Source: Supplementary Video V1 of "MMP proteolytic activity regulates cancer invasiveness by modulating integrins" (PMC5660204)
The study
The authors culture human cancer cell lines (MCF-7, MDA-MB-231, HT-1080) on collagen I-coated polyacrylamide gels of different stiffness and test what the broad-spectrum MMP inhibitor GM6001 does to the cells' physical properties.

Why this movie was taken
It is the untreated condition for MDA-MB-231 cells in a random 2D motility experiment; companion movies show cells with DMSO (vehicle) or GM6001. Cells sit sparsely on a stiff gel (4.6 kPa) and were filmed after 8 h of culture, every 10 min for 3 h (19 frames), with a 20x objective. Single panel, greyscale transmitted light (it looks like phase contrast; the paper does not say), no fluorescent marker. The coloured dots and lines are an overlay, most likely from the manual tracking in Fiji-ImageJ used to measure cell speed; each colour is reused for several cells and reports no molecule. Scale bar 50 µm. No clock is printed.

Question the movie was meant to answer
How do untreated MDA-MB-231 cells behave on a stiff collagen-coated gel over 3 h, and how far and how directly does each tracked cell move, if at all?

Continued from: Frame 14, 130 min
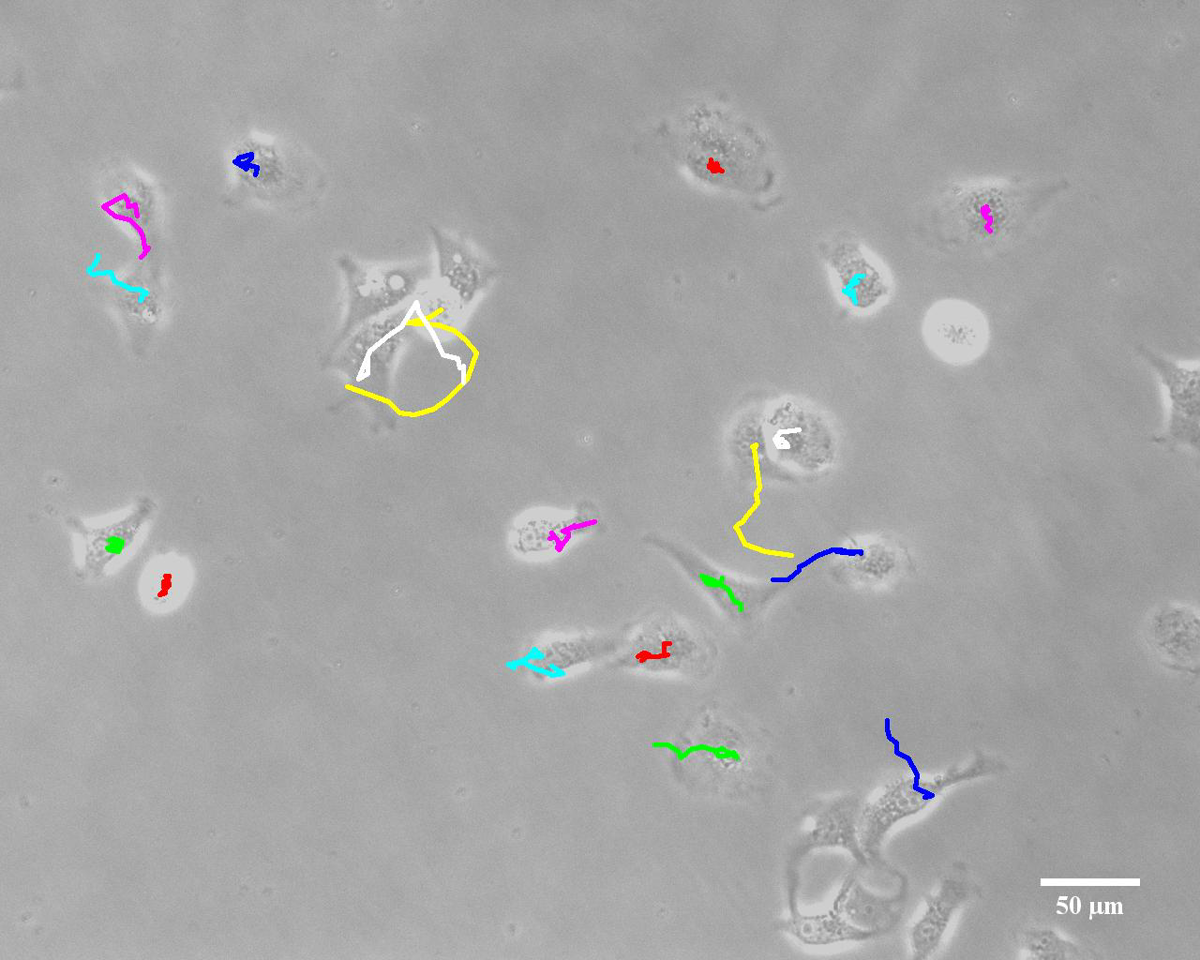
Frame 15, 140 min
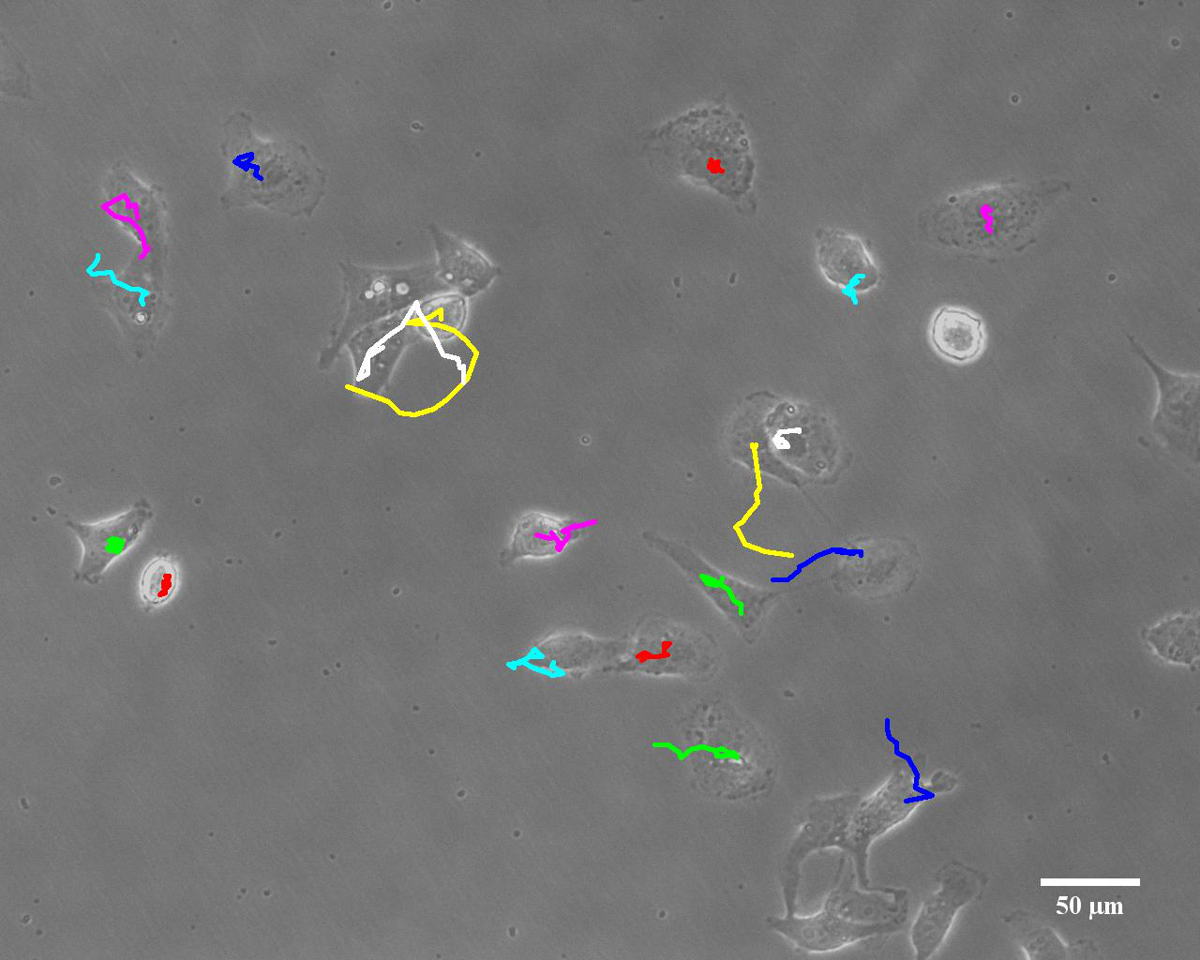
The cells are mostly pulling in edges that gained them no ground. Beside the lower group, the tracked cell gives up its long outward process: the tip recoils by roughly 20-25 µm to a short, knobbed stub, and the body moves about 10 µm back toward its neighbours. That process was probably either a failed front or a tail whose adhesions released under myosin II tension.

In the four-cell group, the mobile cell stays rounded and smooth between its neighbours and its track gains only a few micrometres. The other tracked member withdraws its ruffled outer margin and turns about 8 µm inward, so contact probably holds the group together without giving it a common direction. One broad, isolated cell retracts one side by about 12 µm around a stationary nucleus.

In the central cluster, the recently contracted cell appears to respread, with a scalloped margin. Focus and brightness shifted sharply, so I rely on outlines. The isolated sphere stays smooth and undivided. The compact-pair cell is also undivided but oval, with small processes at its ends, so it has kept or regained some attachment; mitosis remains unproven for both.

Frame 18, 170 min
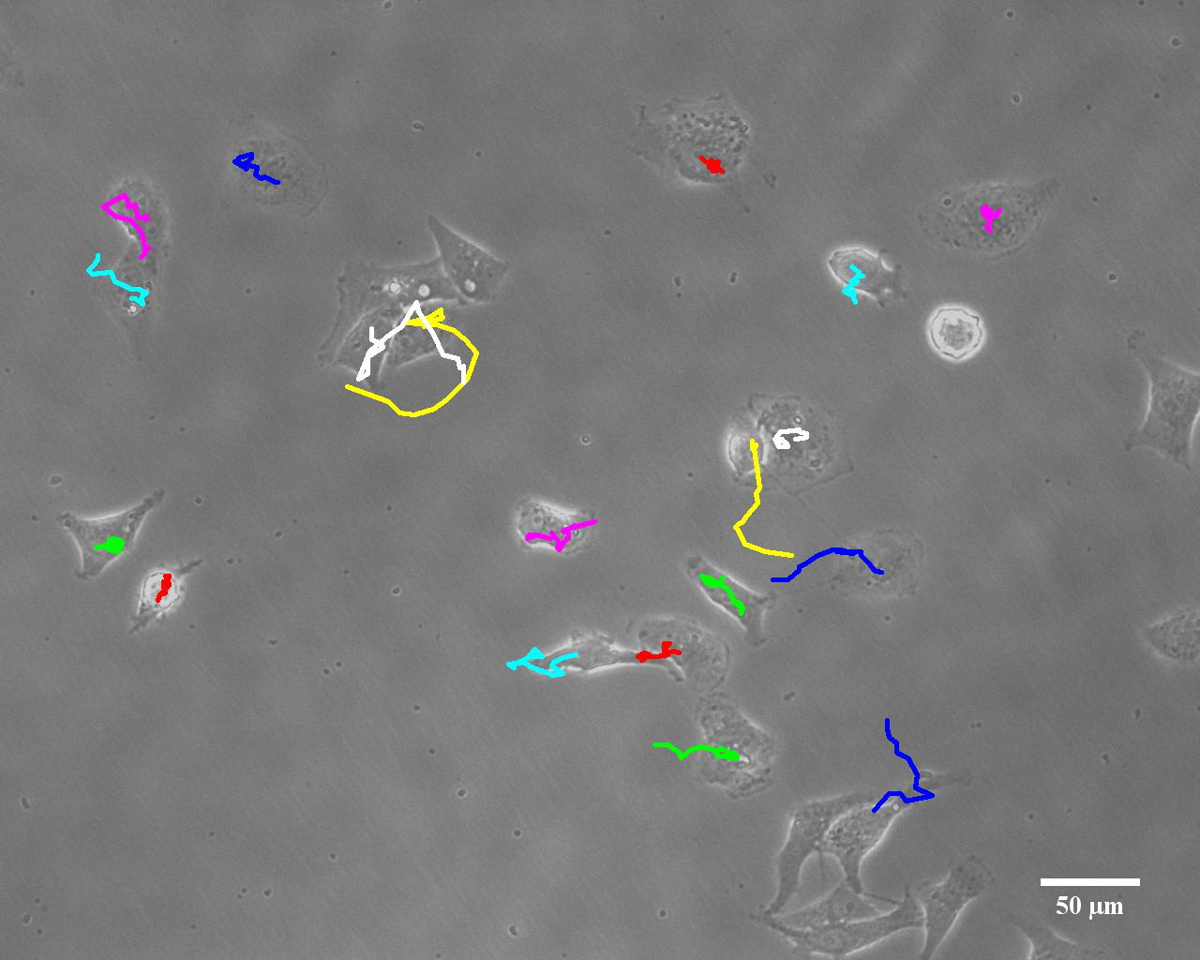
Rounding is proving reversible, so it is a weak sign of mitosis here. In the compact pair, the suspected mitotic cell elongates by 150 min, rounds up with large blebs at 160 min, then extends processes from opposite ends by 170 min without dividing. Its recovery argues against death; temporary loss of adhesion with high cortical tension explains it better. In the central cluster, the cell beside the broad one contracts to a bright, rough-surfaced ball by 160 min and begins flattening ten minutes later. The four-cell group's mobile cell, a smooth ball at 140 min, is flat again by 150 min and spreads into the gap while its nucleus hardly advances. The isolated sphere stays smooth and undivided after about 100 min, so it remains the better mitotic candidate.

In the touching pair, the left cell narrows into a spindle and moves about 11 µm toward its partner, which spreads a fan on the far side; the leader may be pulling, but following is equally possible. The broad cell below them extends a pointed front that meets this partner at about 160 min, and their margins stay in contact, so meeting does not repel them. Nearby, the elongated cell of the central cluster retracts its tail by about 24 µm around a nearly stationary nucleus.

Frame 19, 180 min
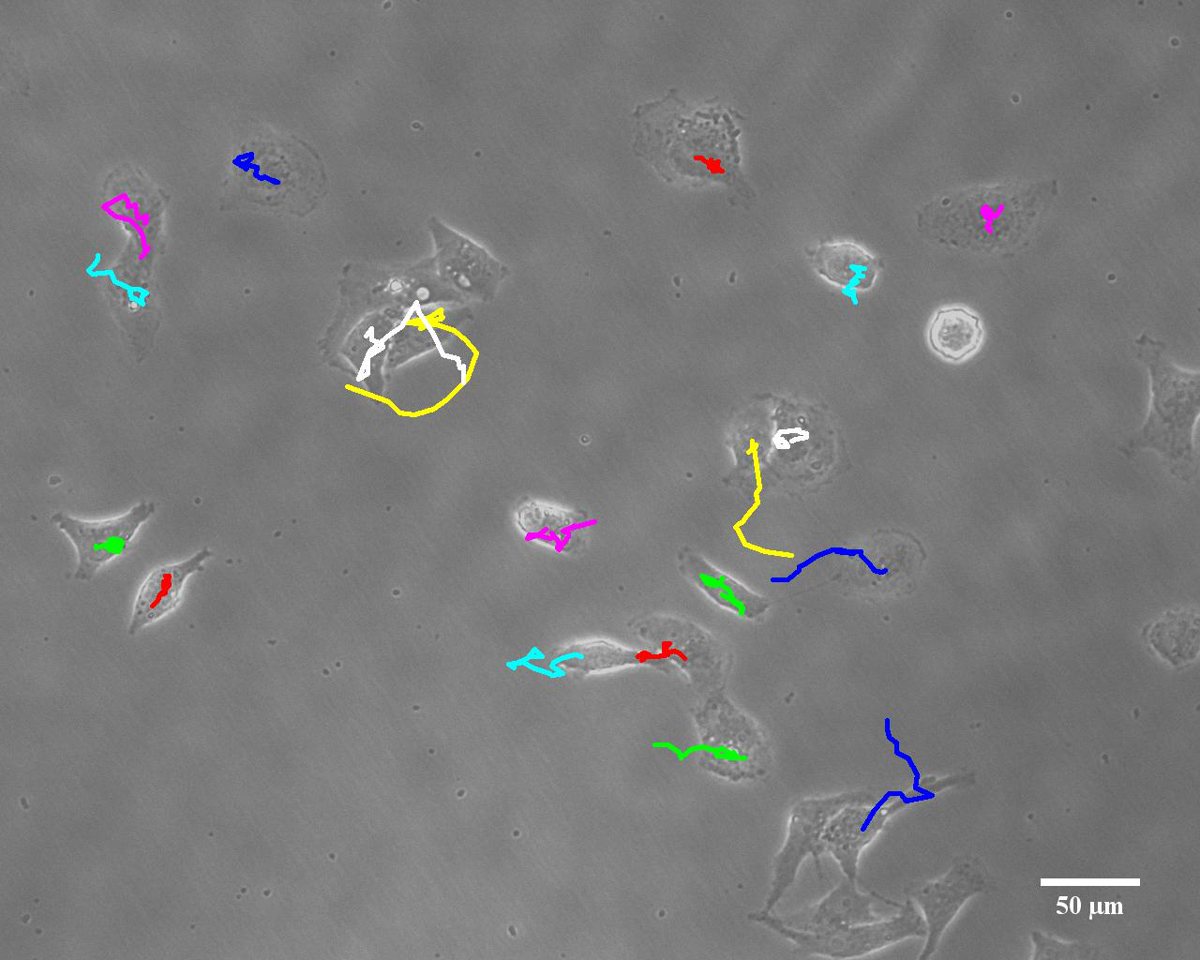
The recently rounded cells complete their recovery, which shows that these cells can lose and rebuild spreading within tens of minutes. The compact-pair cell flattens into a single spindle; this argues against ordinary division, although a failed mitosis cannot be excluded without seeing chromosomes. The central-cluster cell respreads against its broad neighbour, probably as integrin adhesions re-form and Rac-driven actin assembly overcomes cortical tension. The isolated sphere remains undivided after about 110 min; delayed mitosis or lost adhesion both fit.

Near that sphere, a tracked cell reverses polarity: its ruffled end retracts while lobes open on the opposite side, and its body shifts about 6 µm. The lower group's tracked cell moves roughly 11 µm inward, trailing a thin process.

Over 3 h, untreated cells are active but uneven travellers. Two central-cluster cells that began side by side end about 90 µm apart, each with nearly 60 µm net displacement along moderately direct paths. The cell that joined the lower group also nets about 57 µm. The four-cell group's mobile cell ends only about 47 µm from its start despite the longest path, slightly less than its neighbour's 54 µm. Most others net about 25 µm or less, despite ruffling.

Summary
MDA-MB-231 cells grip the collagen-coated gel, push out lamellipodia and pull in their rears. From other work, this depends on integrins, Rac- and Arp2/3-driven actin, and myosin II; none was labelled here. At 0 min most cells are well spread, but few have a clear front. From 10 to 40 min they rebuild their edges faster than they move: fronts switch sides, and the long cell withdraws its tail around a nearly still nucleus. By 70 min the fastest cell has curved around the outside of its four-cell group, which opens a gap but stays joined and draws together by 100 min. A single cell meets the lower group by about 60 min and stays with it. Two members of the central cluster leave in different directions, and one ends against a broad cell between 90 and 100 min. An isolated cell rounds up by 70 min and stays round and undivided to 180 min, while four others round and respread. No division is seen.

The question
The movie answers this clearly for the filmed cells: nearly all remodel their edges, but they travel very unevenly. Net displacements at 180 min run from about 6 to 57 µm. Three cells net about 57 µm: the two departing cluster cells, with net displacement 0.6-0.7 of path length, and the cell that joins the lower group by a more bent route. The four-cell group's mobile cell follows a path of more than 145 µm yet ends only about 47 µm from its start; its neighbour nets about 54 µm. One broad cell nets about 46 µm; the other 13 net about 26 µm or less. For untreated cells in general the answer is partial: one field, 19 manual tracks, 10-min sampling. The DMSO companion field already contains more rounded, less spread cells at 0 min, so fields differ. This movie alone shows nothing about MMPs.

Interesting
1. Rounding is reversible. Two members of the four-cell group (round at 70 and at 130-140 min), the compact-pair cell and a central-cluster cell become round, then respread without dividing; the compact-pair cell blebs at 160 min and recovers. This could be temporary loss of adhesion with high cortical tension. I am confident of the reversal, not the cause. H2B, paxillin and myosin II reporters would separate it from normal or failed mitosis, including in the cell still round at 180 min.

2. Contact may redirect cells without dispersing them. The four-cell group stays together while its members swap positions, the touching pair closes its gap, and a broad cell meets that pair at about 160 min without being repelled. MDA-MB-231 cells lack E-cadherin (PMC6875428), so other adhesions or crowding could act. Confidence is moderate. Compare turning in isolated and touching cells, then deplete other candidate adhesion molecules.

3. Edge activity is a poor guide to travel. The long cell loses its tail and ends broad, only about 25 µm away, so competing fronts may cancel. I am fairly confident of the mismatch. Track nuclei and outlines separately with a Rac activity sensor, and use local photoactivation of Rac to test whether one dominant front restores travel.

